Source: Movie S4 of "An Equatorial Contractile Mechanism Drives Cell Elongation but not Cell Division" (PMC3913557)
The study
The authors examine the actin and myosin network of notochord cells in living embryos during the stage when these cells, which no longer divide, lengthen along the anterior-posterior axis. They ask how the network is organised and what it contributes to the change in cell shape.

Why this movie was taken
It is one of several live recordings of actin made with different probes in normal cells. The cell expresses mCherry-UtrCH, a utrophin-derived probe that binds endogenous actin filaments (shown in grey, brighter where there is more labelled actin). The related still figure gives the age as 18 h after fertilisation. Notochord cells are roughly cylindrical: the two lateral domains, at the ends, contact neighbouring notochord cells; the basal domain is the circumferential side surface; the equator lies midway between the ends. Each frame is a maximum projection of 14 confocal sections 0.5 µm apart, one every 12 s, for about 6 min (30 frames). Single panel; no scale bar or clock.

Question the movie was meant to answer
Do labelled actin filaments change position or orientation over minutes, and if so where and in which direction?

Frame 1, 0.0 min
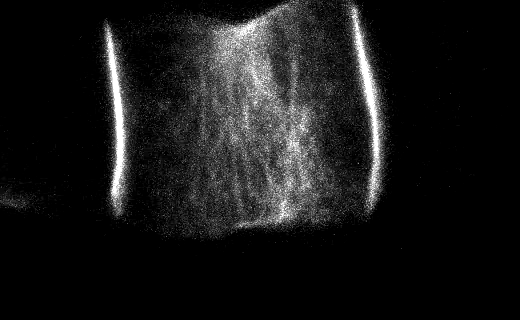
This notochord cell is one of a single file of 40 forming the stiff rod of the Ciona tail. It has stopped dividing and now lengthens along the anterior-posterior axis. If its volume stays roughly constant, narrowing its girth must push the ends apart, so a contractile actomyosin belt under the basal membrane could drive elongation, much as a cytokinetic ring squeezes a dividing cell. The utrophin probe shows where filaments are, but not whether myosin is pulling on them; the movie asks whether those filaments move or turn over minutes.

At this moment the cortex is already regionalised. Actin is densest at the two lateral domains, where the cell adheres to its neighbours, and in a broad equatorial zone of the basal cortex, while the basal cortex between them is sparse. Many equatorial strands run around the circumference, perpendicular to the long axis, but the zone is loose and slanted, with denser patches and an actin-poor gap rather than one tight ring. The basal surface dips inward where equatorial actin is concentrated on one side, which fits local constriction, though a single frame cannot show tension. Filaments could have gathered here by flowing from the flanks or by assembling in place; the coming frames should help separate these.

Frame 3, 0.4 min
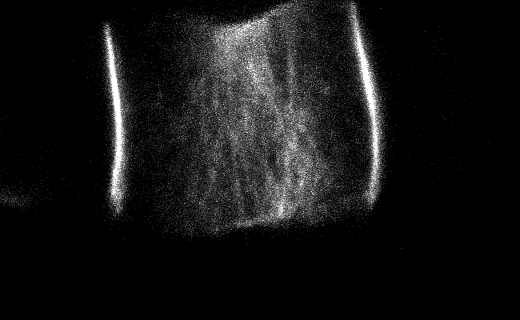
The equatorial actin network keeps its overall layout over these 24 s, so the broad, slanted belt is not a chance arrangement that disappears within seconds. The dense patches, the circumferential strands and the actin-poor gap can all be recognised again. The isolated strand beside the gap shifts slightly toward the equatorial zone while staying perpendicular to the long axis.

This could be the start of cortical flow, with filaments carried along the membrane by a myosin-generated tension gradient. The whole cell drifts a little the same way, so part of the displacement is not flow. Relative to the two lateral domains, however, actin on both flanks has already closed on the equator by about half a percent of the cell length, with cortex near the equator moving less. That is the pattern expected of convergence, but the step is small and needs confirming over longer intervals.

The belt and both lateral domains dim together by a little over a tenth, so bleaching probably explains most of the fading and filament turnover cannot be read from it. The basal indentation does not measurably deepen.

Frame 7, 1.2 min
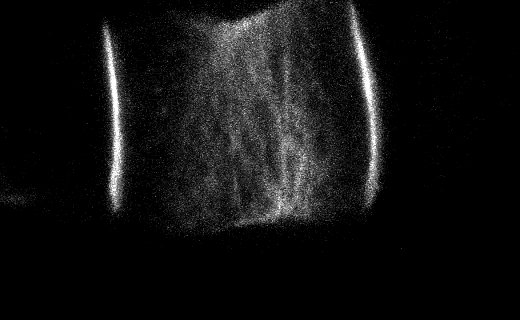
Actin filaments on both flanks are now moving toward the equator, the first clear sign of cortical flow. On one flank the isolated circumferential strand advances steadily over 48 s, without a jump, and narrows the actin-poor gap ahead of it, while the dense strands farther around the same flank shift the same way. Both lateral domains move only about a third to a half as far, so drift cannot explain it. On the opposite flank the outer strands advance the other way, against that drift, which makes their flow easy to miss by eye. Measured against the cell ends, the outer cortex on each side gains about 1.2% of the cell length, whereas cortex near the equator hardly moves. The strands stay perpendicular to the long axis, suggesting that filaments are carried sideways as bundles, probably by myosin pulling within the equatorial network. Drift or rolling of a slanted belt would shift both flanks the same way, so neither can produce this.

The oblique equatorial patch across the gap fades, mainly after 0.8 min, while nearby strands persist. This favours local filament loss or dispersal over uniform bleaching, although a focus change remains possible. If filaments both arrive and disassemble, the belt could persist without steadily thickening.

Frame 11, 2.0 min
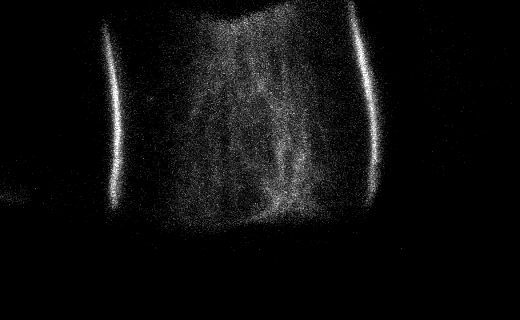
Actin filaments keep converging on the equator from both flanks, and the case for cortical flow is stronger because both lateral domains now hold almost still. On the flank first tracked, the isolated strand and the paired dense strands farther around the circumference shift steadily by similar amounts, a little over 1% of the cell length in 48 s, while staying nearly perpendicular to the long axis. On the opposite flank the outermost cortex advances about as far, and strands nearer the equator only about half as far. Speed that falls toward the equator is what a contracting belt would give if it pulls in crosslinked cortex from both sides, probably through myosin.

The network also remodels as it moves. An oblique strand bridging the equatorial zone and the dense strands becomes distinct by 1.6 min, while the isolated strand fades and the actin concentrated at the basal indentation disperses. Filament turnover could explain this, but the lateral domains dim by the same fraction as the belt, nearly a quarter, so bleaching or focus change contributes more than I allowed earlier. The indentation does not deepen, so flow here is not accompanied by measurable constriction.

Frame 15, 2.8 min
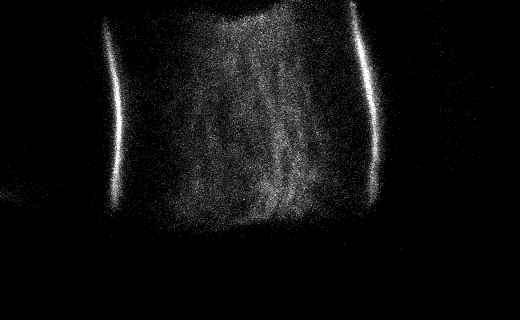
The actin network keeps creeping toward the equator, but its filaments do not all move at one speed. On the flank first tracked, the outer of the paired circumferential strands shifts inward more than the inner one, so the space between them narrows. The neighbouring lateral domain stays nearly still, and the opposite one drifts slightly the other way, so whole-cell drift cannot produce this. Cortex farther from the equator closing on cortex nearer it is compression, as expected if myosin probably draws crosslinked bundles into the belt. The opposite flank still advances toward the equator, but weakly here, only about a third as far, so the two sides need not pull evenly at every moment.

The belt does not thicken as strands pack together. The dense strands become more diffuse, while thin parallel strands stay aligned around the circumference, so filament loss or unbundling may offset what flow delivers; a slight focus change could also blur them. The whole cell looks brighter at 2.8 min than just before and after, lateral domains included, so this is a fluctuation in the recording and not recovery of actin. Actin is only slightly more concentrated along the basal indentation, and the indentation deepens little if at all.

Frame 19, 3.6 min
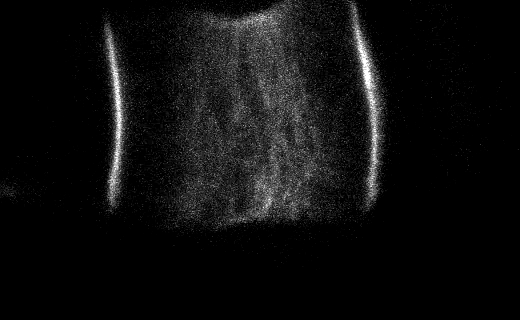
The actin network keeps converging on the equator at close to its earlier pace. On the flank first tracked, the inner circumferential strand and cortex outside it move inward by about 1% of the cell length or slightly more, and on the opposite flank strands advance by about half as much. Both lateral domains tilt a little, one end swinging each way, but the strands also move relative to the tilted domains, so the advance near the basal edge is flow and not only tilt. With both sides arriving, the belt receives filaments continuously.

A fainter strand becomes traceable along the outer edge of the belt from 3.2 min and moves inward, while the dense partner strand near the basal edge disperses. Another strand becomes distinct near the equator by 3.4 min. Local assembly or bundling of filaments, offset by loss elsewhere, could maintain the belt without thickening it, although focus changes could mimic some of this. The belt also loses much of its slant, as the dense actin near the basal edge opposite the indentation is carried toward the equator. Actin lines the basal indentation more continuously, but the indentation does not measurably deepen.

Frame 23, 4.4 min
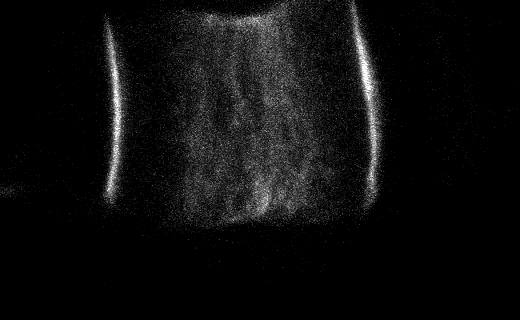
Cortical flow continues from both flanks while the finest strands come and go. On the flank first tracked, circumferential strands gain a little over 1% of the cell length toward the equator in 48 s, no slower than before. The dense strand near the basal edge opposite the indentation moves just as far and becomes more compact. The nearby ends of both lateral domains tilt the same way but much less, so most of its advance is flow. On the opposite flank the outer strands advance about 1% and those nearer the equator about half that, while their lateral domain drifts slightly the other way. Convergence from two sides is therefore clear in this interval, as expected if the belt probably pulls on cortex both ahead of it and behind it.

Along the outer belt on the first flank, fine circumferential strands look distinct to about 4.0 min and softer at 4.4 min, yet their paths can still be followed, so this is a modest blurring that slight focus change or partial unbundling could cause, not wholesale loss of filaments. Actin at both basal edges of the belt grows brighter relative to the rest, which suggests that arriving filaments accumulate there. The indentation does not deepen, so constriction remains too slow to resolve here.

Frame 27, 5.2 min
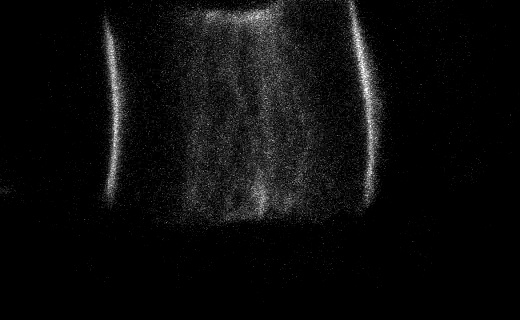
Actin still flows toward the equator from both sides, but more slowly on the flank first tracked. Cortex there gains about 0.7% of the cell length in 48 s, roughly half its earlier pace, while the outer strands of the opposite flank keep advancing by about 0.9%. The cell drifts slightly, yet the dense strand near the basal edge opposite the indentation moves farther than the lateral domains do, so its advance is still flow. A thin strand in the outer belt becomes distinct again at 4.6 to 4.8 min and then blurs, one more sign that bundles form and loosen within the moving network.

The most marked change is at the basal edge: actin along the indentation holds or slightly gains brightness while the rest of the belt dims by about a fifth, and it becomes a continuous band with a separate dense patch at one end. Accumulation or bundling there is plausible, but a small roll that turns the cortex edge-on could look the same. Broad equatorial actin gives way to fainter, straighter strands; most of that dimming exceeds the slight fading of the lateral domains, so local loss probably contributes.

The indentation becomes shallower and the cell slightly wider at the belt, so there is no narrowing.

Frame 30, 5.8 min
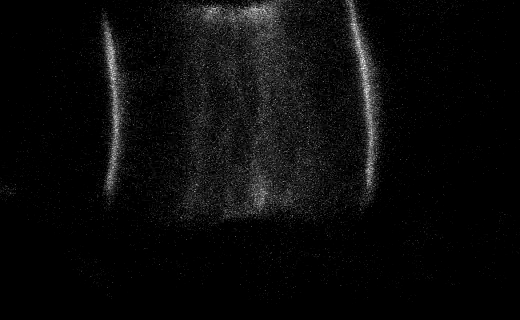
The equatorial actin belt holds its place while its outer strands on one flank dissolve and flow slows. Strands on the opposite flank still edge toward the equator by less than half a percent of the cell length in 36 s, and those on the first flank by about as little, so convergence is weak here but has not clearly stopped. On the first flank, the outer strands still traceable at 5.2 min weaken by 5.4 min and merge into diffuse actin by 5.6 min, having barely advanced. Unbundling or filament loss, perhaps by a severing protein such as cofilin, is plausible, but the neighbouring lateral domain dims too, so bleaching probably hides part of the network.

The indentation and the opposite basal surface shift together, showing drift without measurable narrowing.

Over the whole movie, actin converges on the equator from both flanks, fastest in the outer belt and almost still midway between the ends. Strands stay largely circumferential throughout. Flow can therefore supply the belt continuously. Yet the belt never becomes denser, which suggests that filaments are removed about as fast as they arrive. The link from this flow to constriction remains unshown here, because the cell neither narrows nor lengthens measurably in under 6 min.

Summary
Ciona notochord cells elongate without dividing. Because their volume is probably near constant, squeezing the girth should push the ends apart, and a circumferential actin belt under the basal membrane could supply that force. Here the belt is broad, slanted and made of loose strands at 0.0 min, separated by sparse cortex from the actin-rich lateral domains. Throughout the movie, strands on both flanks move toward the equator relative to the lateral domains, probably pulled by myosin, which is not labelled. Drift of the whole cell hides much of the slower flank's movement. Flow is fastest in the outer belt, near zero midway between the ends, and slows after about 4.4 min on one flank. Meanwhile fine strands appear, blur and disappear. By 5.8 min the belt is fainter and straighter, with dense actin remaining at the basal edges. Bleaching accounts for much of the dimming, since the lateral domains fall to about half. Convergence at these speeds would pack the belt by roughly a third, yet it never becomes denser, so filaments are probably being lost as others arrive. Fast turnover fits other work, where bleached belts recover with a characteristic time of about 90 s (PMC4612727). The cell neither narrows nor lengthens measurably.

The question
Yes for position. Circumferential strands approach the equator from both flanks (compare 0.4, 1.2, 2.0 and 4.4 min relative to the lateral domains). The outer belt averages about 1.5% of the cell length per minute on one flank and 1.1% on the other, and strands nearer the equator move more slowly. The stationary line lies within a few percent of the midpoint between the ends. The dense actin at the basal edge opposite the indentation moves about 7% of the cell length toward the equator by 5.8 min. Orientation changes little: strands stay, on average, within about 10 degrees of circumferential, and the main change is loss of an oblique patch and of the belt's slant. Opposite movements on the two flanks exclude drift or rolling as the explanation. In other work, too, filaments flow into this belt from both sides (PMC4612727).

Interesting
1. The slanted belt becomes nearly perpendicular to the long axis, mostly between 2 and 4 min. Flow itself may do this: dense actin lying off-centre near one basal edge is carried to the equator while an oblique patch on the other side fades. Confident of the change, moderately sure of the cause. Test: three-dimensional tracking with a membrane marker, with and without myosin inhibition.

2. The two flanks are not equally fast at every moment. One leads by about threefold near 2.8 min, then slows after 4.4 min while the other continues. Myosin activity or anchorage could fluctuate on each side, or differ between anterior and posterior; the anterior end is not identified. Low to moderate confidence. Test: image myosin and actin together in many cells of known polarity, measuring both flanks.

3. The indentation broadens and becomes shallower while actin along it brightens relative to the belt, ending in two patches (4.4 and 5.8 min). Constriction could pulse and relax, or neighbouring tissue could press less; tilt or focus change could also explain it, and one shoulder of the indentation lies outside the recorded field. Low confidence. Test: longer volumetric imaging with a membrane marker, and laser cuts across the belt to measure recoil over time.

